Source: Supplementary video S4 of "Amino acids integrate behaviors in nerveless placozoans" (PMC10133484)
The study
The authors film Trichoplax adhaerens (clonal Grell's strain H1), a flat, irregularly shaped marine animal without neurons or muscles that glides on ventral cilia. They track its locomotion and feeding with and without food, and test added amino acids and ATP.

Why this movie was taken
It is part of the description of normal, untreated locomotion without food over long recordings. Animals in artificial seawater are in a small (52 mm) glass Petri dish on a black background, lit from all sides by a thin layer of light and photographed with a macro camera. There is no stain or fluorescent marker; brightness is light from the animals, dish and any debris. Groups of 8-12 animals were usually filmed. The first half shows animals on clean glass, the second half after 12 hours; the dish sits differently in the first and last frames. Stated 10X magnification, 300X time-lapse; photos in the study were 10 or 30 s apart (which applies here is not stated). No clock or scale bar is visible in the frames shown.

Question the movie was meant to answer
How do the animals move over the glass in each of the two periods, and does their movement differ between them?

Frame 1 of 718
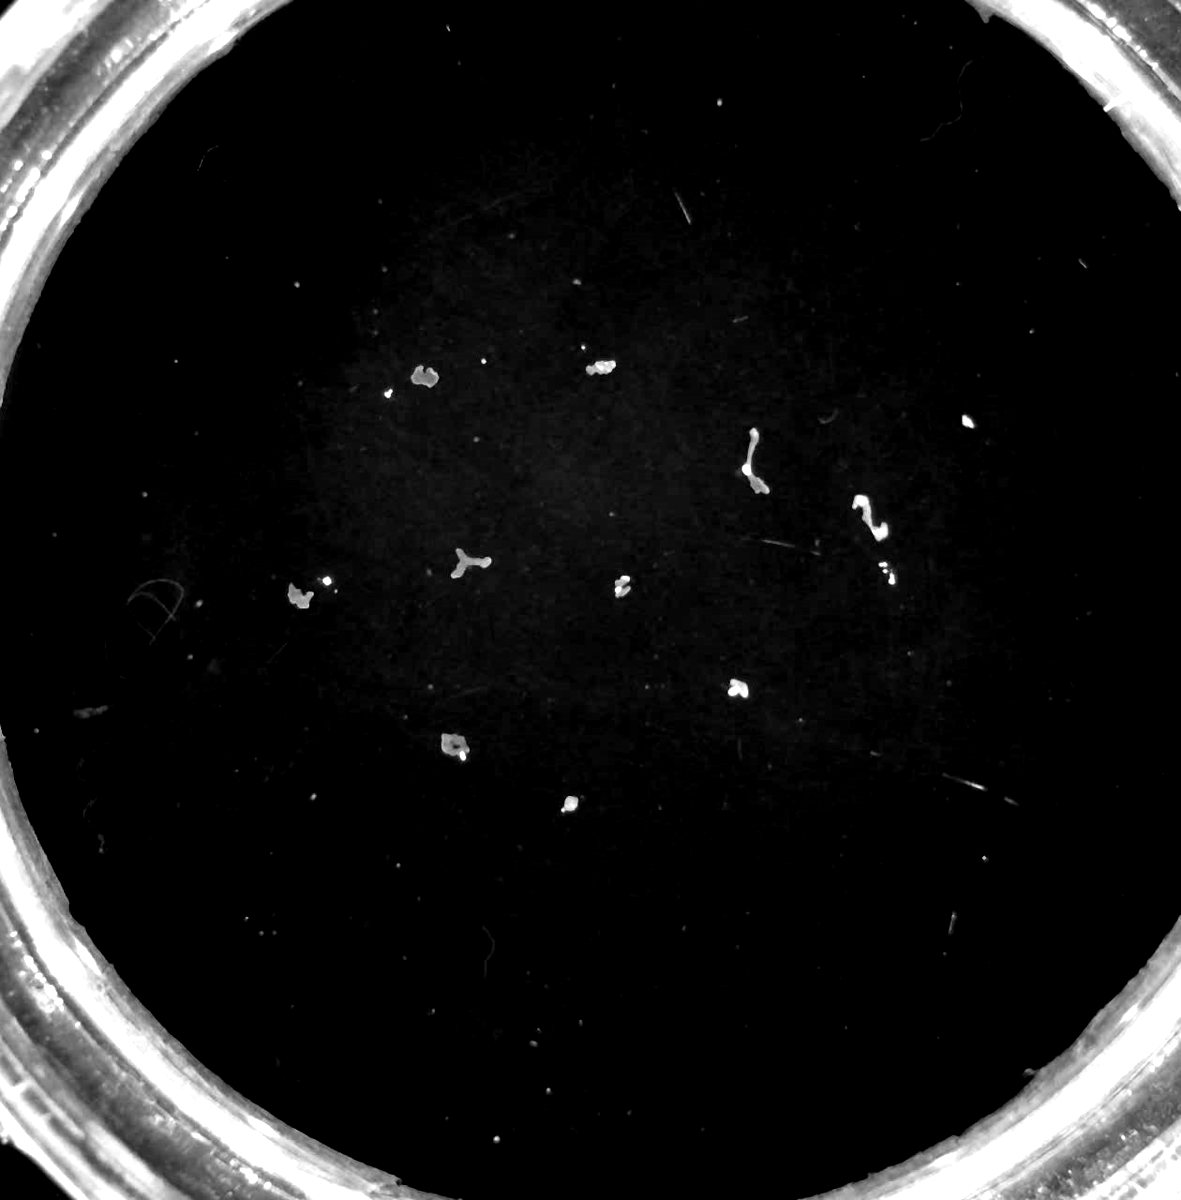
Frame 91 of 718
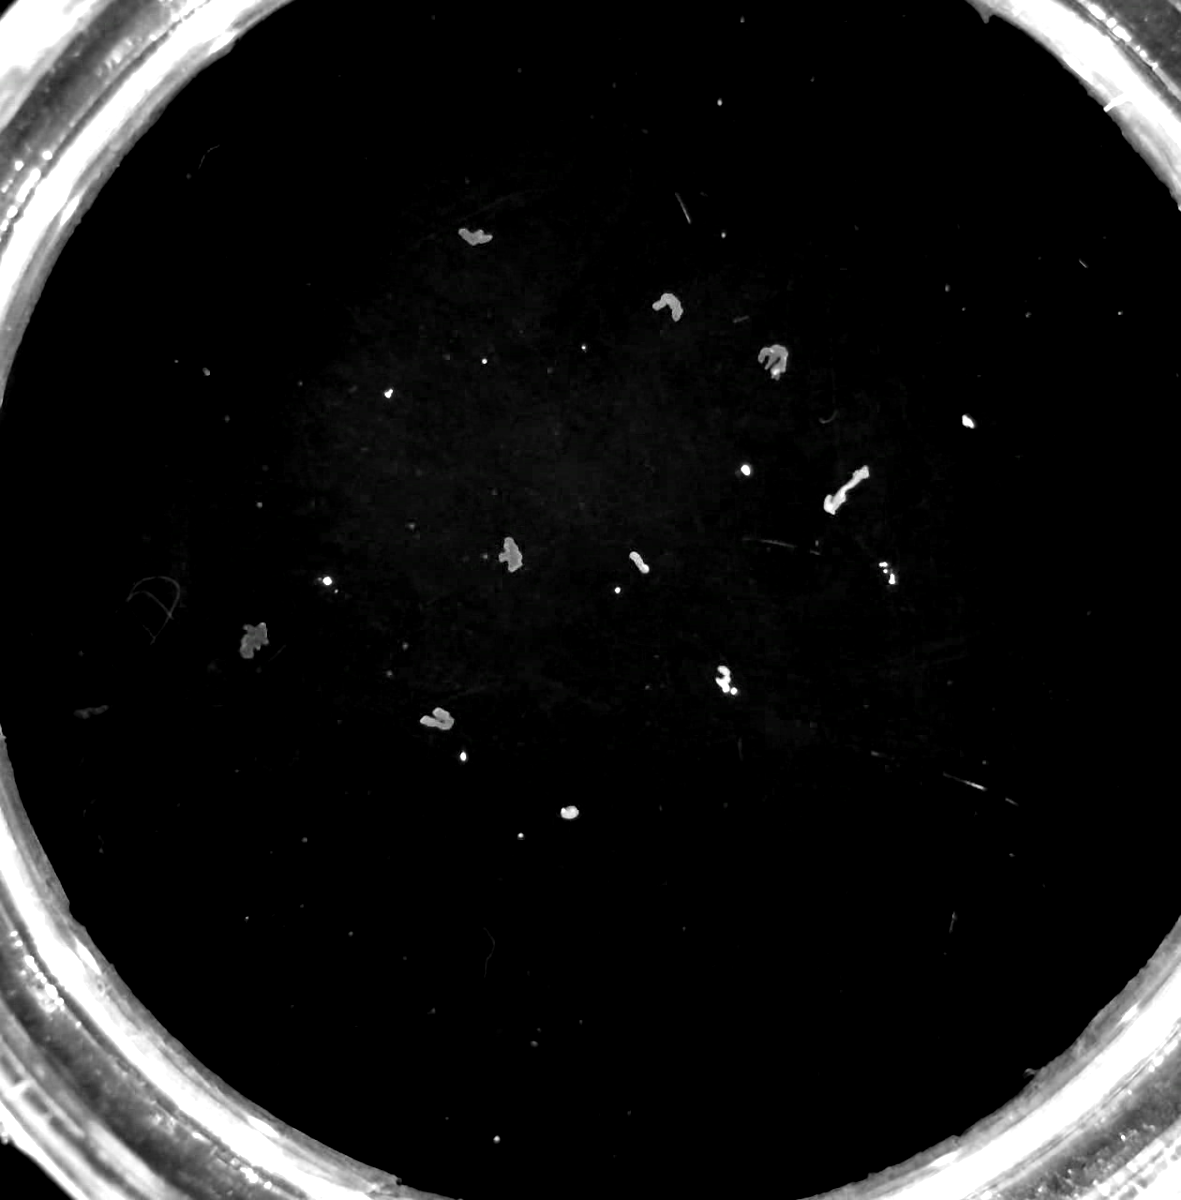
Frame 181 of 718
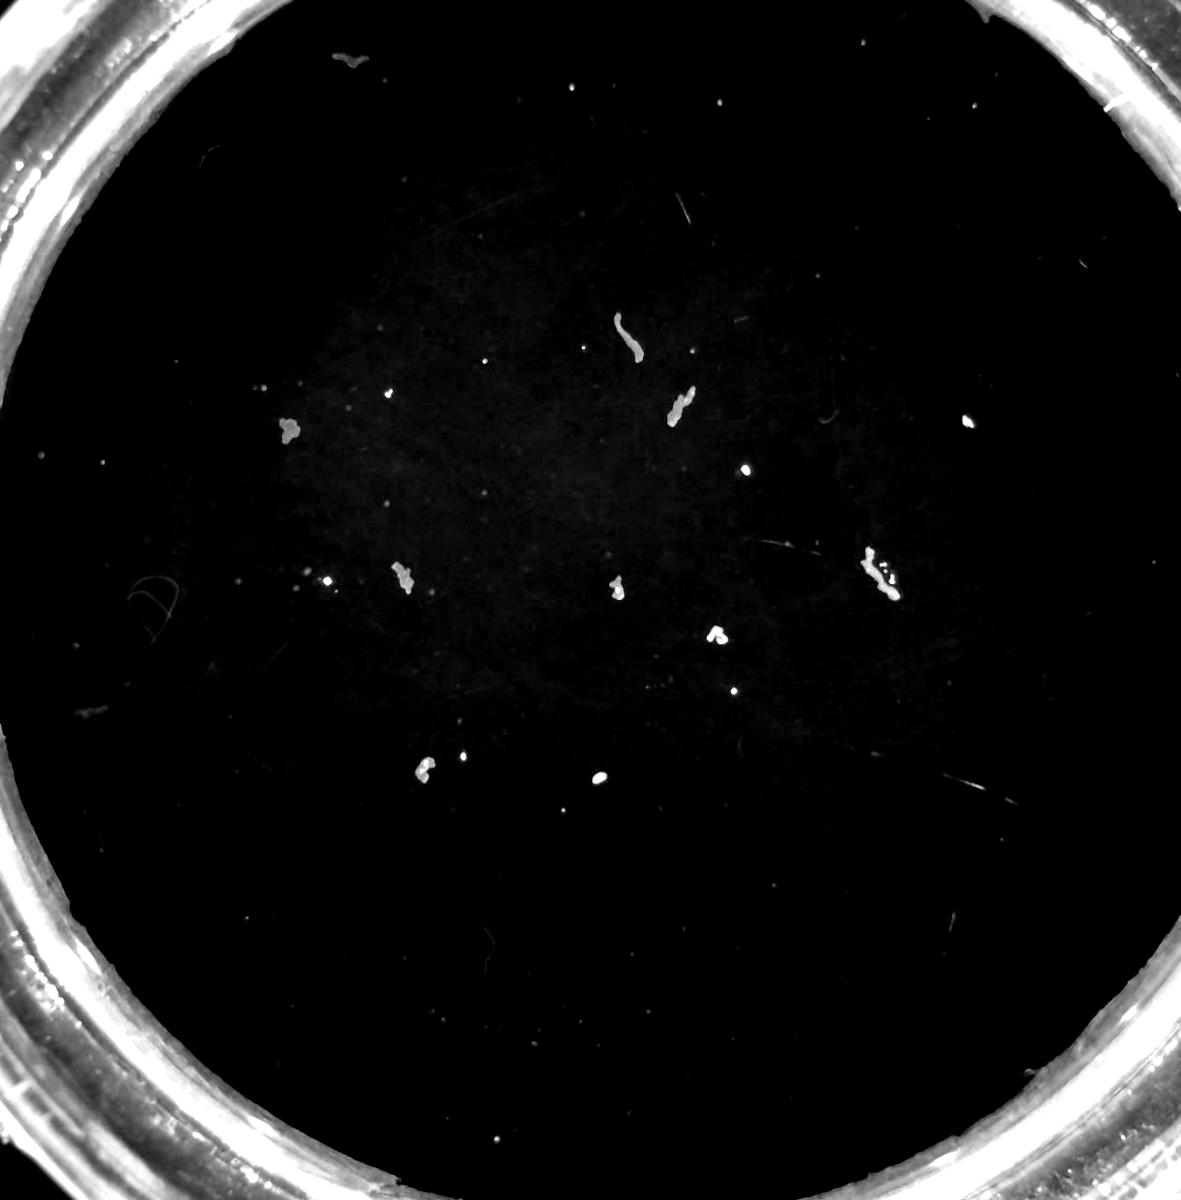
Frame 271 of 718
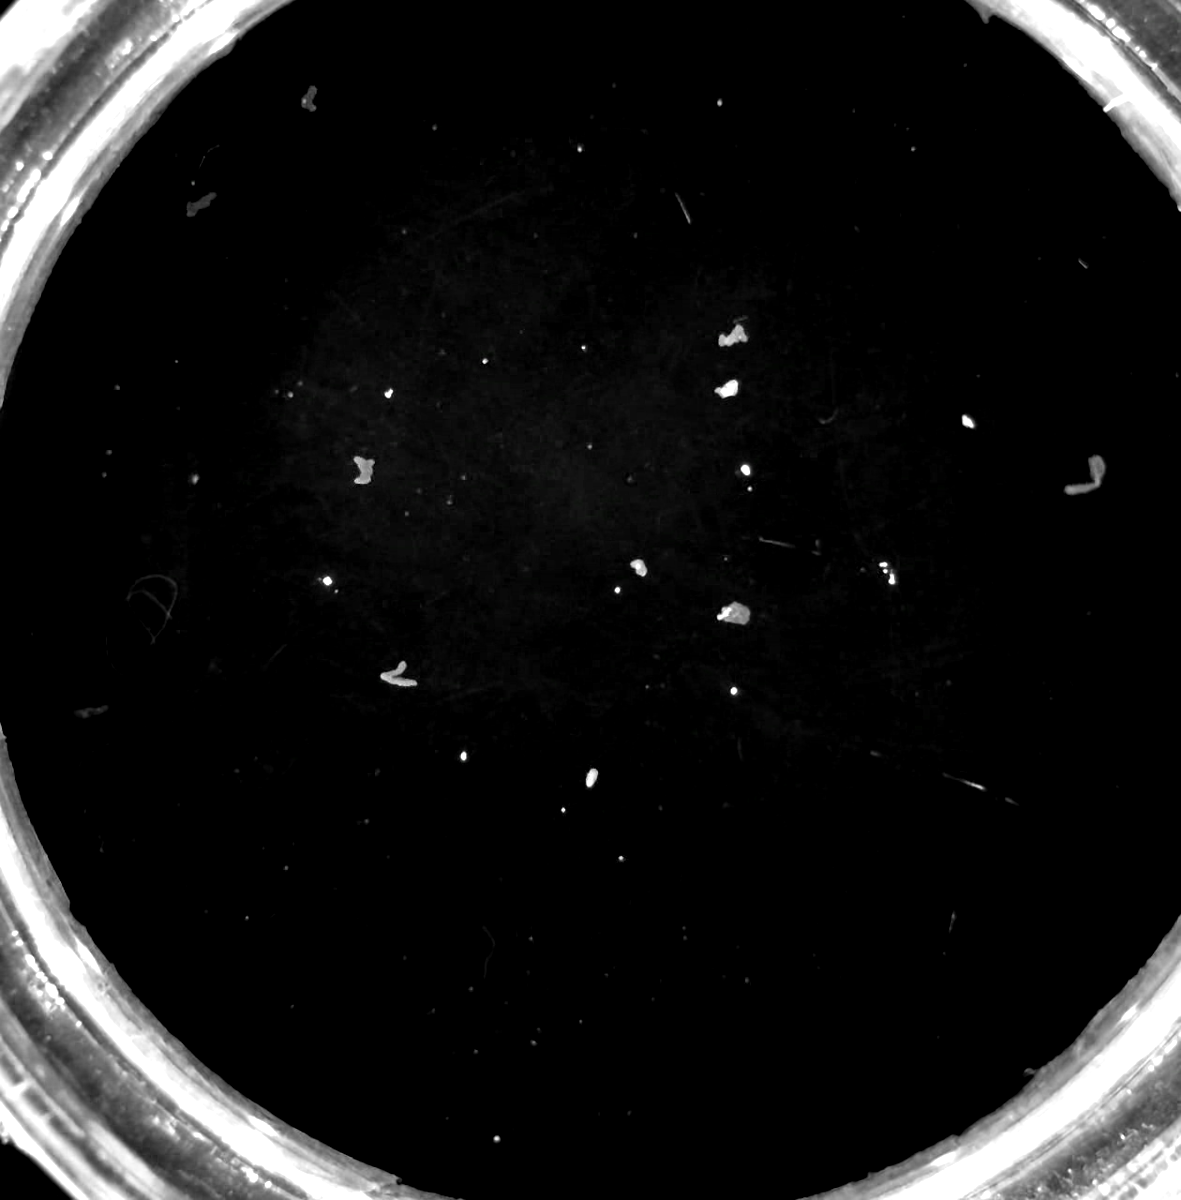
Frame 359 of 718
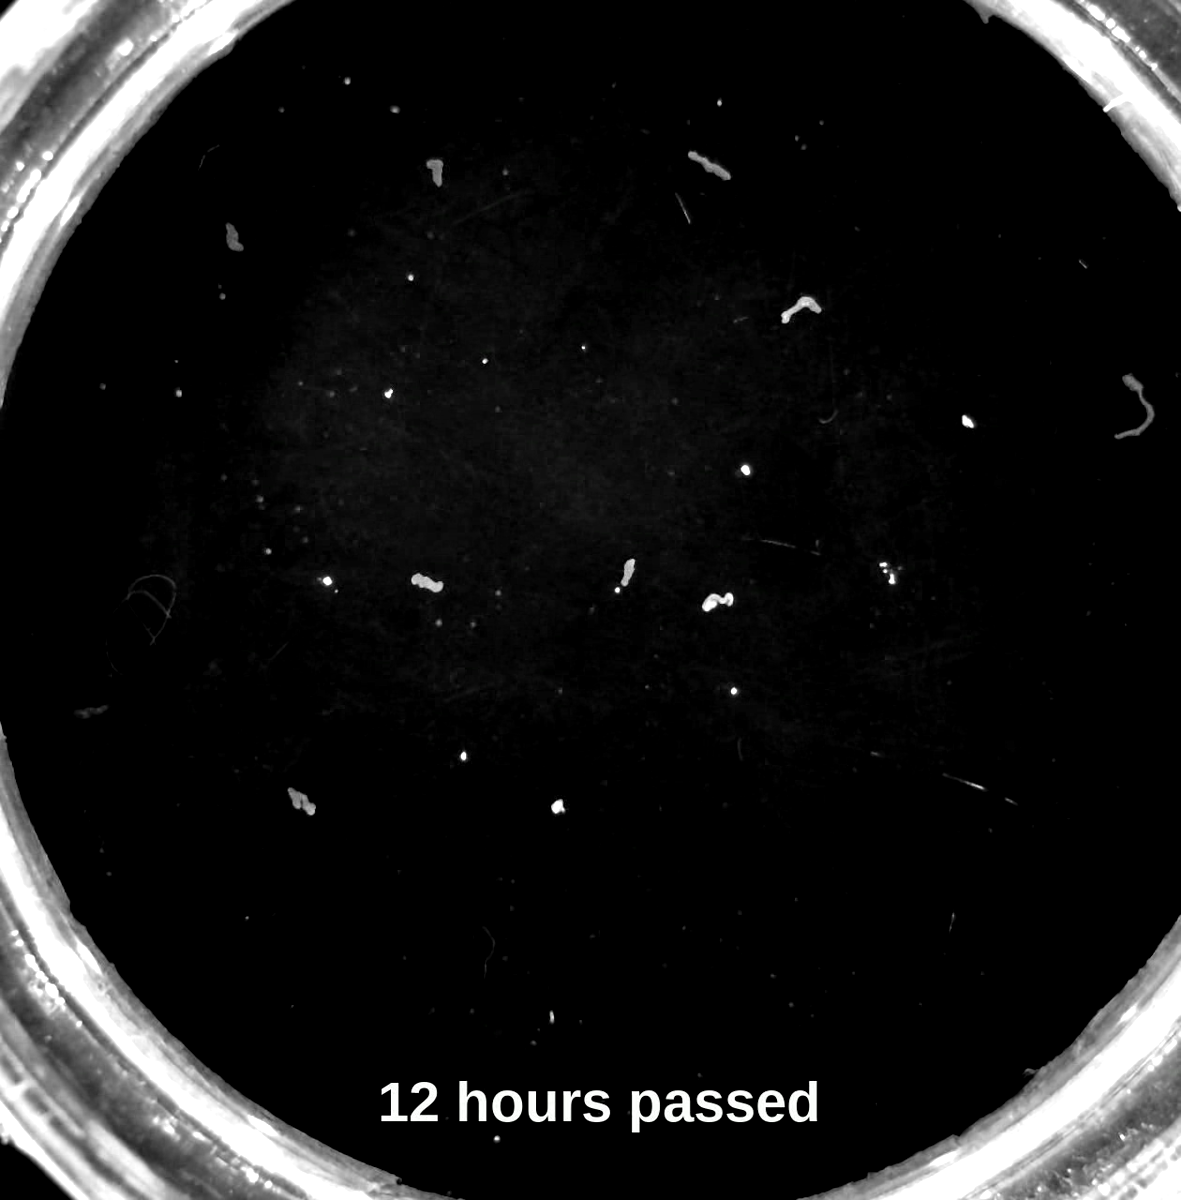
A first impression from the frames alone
Animals glide off bright specks that stay exactly where the bodies were first sitting. Seen: at frame 1 about five of ten animals overlie or touch a bright speck. By frames 21-181 several specks are uncovered and stay fixed as the animal leaves. Earlier notes judged this overlap higher than random placement would give. Known: newly placed Trichoplax can leave mucus clots at first attachment (PMC6737977). Inference: the specks may be attachment deposits or shed tissue, so the 'clean' glass would be conditioned by the animals within the first minutes. Debris carried over in the same pipetted drop is the main alternative.

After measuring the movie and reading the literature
Animals start beside fixed specks, origin unknown
At the start of this one recording, 5 of 10 Trichoplax sit on or against bright grains that stay put when the animals glide away, far more than chance; what the grains are is untested, but they are already there in the first frame and are most likely grit carried over with the animals.

The reader's observation holds, in one dish. In the first frame, 5 of 10 animals overlie or touch a bright, compact speck. Rotating and shifting the speck pattern gives 0.3 contacts on average (p=0.0002), and scattering specks within the animals' area never gave five in 20,000 draws. Contacts then fall to about chance by frame 121. The dish does not drift, most uncovered specks stay within a fraction of a pixel, and brightness is steady. One correction: the cluster near the long band lies beside that animal, about 31 px away, not under it at the start.

What the specks are is untested. The deciding controls, a bare dish, animal-free culture water and stains, cannot be run on these files. Mayorova et al. found that Trichoplax placed on glass leaves a mucus tangle where it first attaches, so a deposit is a fair thought. But those clots were lectin-stained. Here the bodies are unstained, sharp and roughly 0.15-0.4 mm across on an inferred scale. They are visible beside or through animals in the earliest frames. None was seen to form later; the single candidate proved to be an animal.

Other movies give a weak negative. In Videos 12, 11, 5 and 1, all 14 animal-sized start sites that were vacated and not hidden by drawn tracks are bare, though the same measurement detects small fixed specks there. How long those animals had been in their dishes is unknown.

The paper supplies an ordinary candidate. Its Methods warn of bright calcareous inclusions and sediment in algal cultures. Grains stuck to the animals' mucus, or pipetted with them, would be left where each animal settled. That fits the starting pairing, its decay, steady brightness and variation among movies. Against it, animals first spent 1 h in a clean dish, and one animal has no speck near it while one large speck has no animal. I put carry-over at about 60%, shed tissue at 18%, debris the animals settled on or clung to at 12%, and a bare mucus clot at 5%. Some clinging seems to occur: one animal stretches with its end held at a speck, and one 12-hour frame of eight shows excess contact.

The parts of the paper I viewed do not report the specks. It shows that glass is conditioned by crawling animals (Fig. 2F), so specks are not needed to explain faster movement. I could not trace them into the 12-hour half.

Conclusion: a real, non-random starting pairing in one recording, probably a transfer artefact.

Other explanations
1. Tissue or cell clumps shed at attachment, about 18%. For: pairing by animal, weak size trend (p=0.05, n=7, confounded by lighting). Against: 0 specks seen forming, 0 left at later rests, 14 of 14 sites elsewhere bare. Extruded cell clusters are known after X-rays (PMC8635375), a different setting.
2. Mucus clot at first attachment, alone about 5%. For: Mayorova et al. describe it. Against: theirs were lectin-stained; these are unstained, sharp and as bright as an animal.
3. Debris already on the glass that animals settled on or clung to, about 12%. For: one animal stays pinned at one end to a speck while stretching (frame 41); the animal at (617,590) returns repeatedly; one of eight frames tested in the 12-h half shows excess contact (2 touching, p=0.004). Against: later contact in this half falls to chance, and the other seven 12-h frames do not differ from chance.
4. Chance overlap, about 3%: rejected by two nulls, with the caveat of testing after noticing.
5. Camera or display artefact, below 2%: specks keep position while animals cover and uncover them.

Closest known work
Nearest: PMC6737977 (passages read): animals placed on a coverslip leave a tangled mucus mass at first attachment and a thin trail after. Same: residue at the first resting place. Different: seen by lectin stain, not as compact bright grains. Left as new: only the start pairing of unstained bright grains with 5 of 10 animals in one movie, origin unknown.
PMC10133484, source paper (passages read): glass conditioned by crawling animals; nothing about specks.
PMC8635375 (passages read): X-rayed Trichoplax extrude cell clusters that round up and die. Different: irradiation, days to weeks.
PMC11751234 (passages read): culture dynamics; no start-site residue in those passages.
PMC4558020: abstract opening only.

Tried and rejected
Speck patterns of the two halves matched to see whether grains survive 12 h: best match 4, same as shuffled patterns (3-4); a planted positive control recovered 9. Persistence not shown, and same dish unverified.
Newly formed fixed specks: only (726,609), viewed and found to be a moving animal.
Fading or consumption of specks: none.
Size scaling: not significant, confounded by lighting.
Apparent repeats elsewhere: a 'fixed' object at a start site in Video 12 (359,611) and one in Video 1 (324,306) change shape and so are animals; the Video 12 one left by frame 160 with a bare site, the Video 1 one never left. In Video 11 a small bright object near a start shifted over the clip; its identity is unresolved.

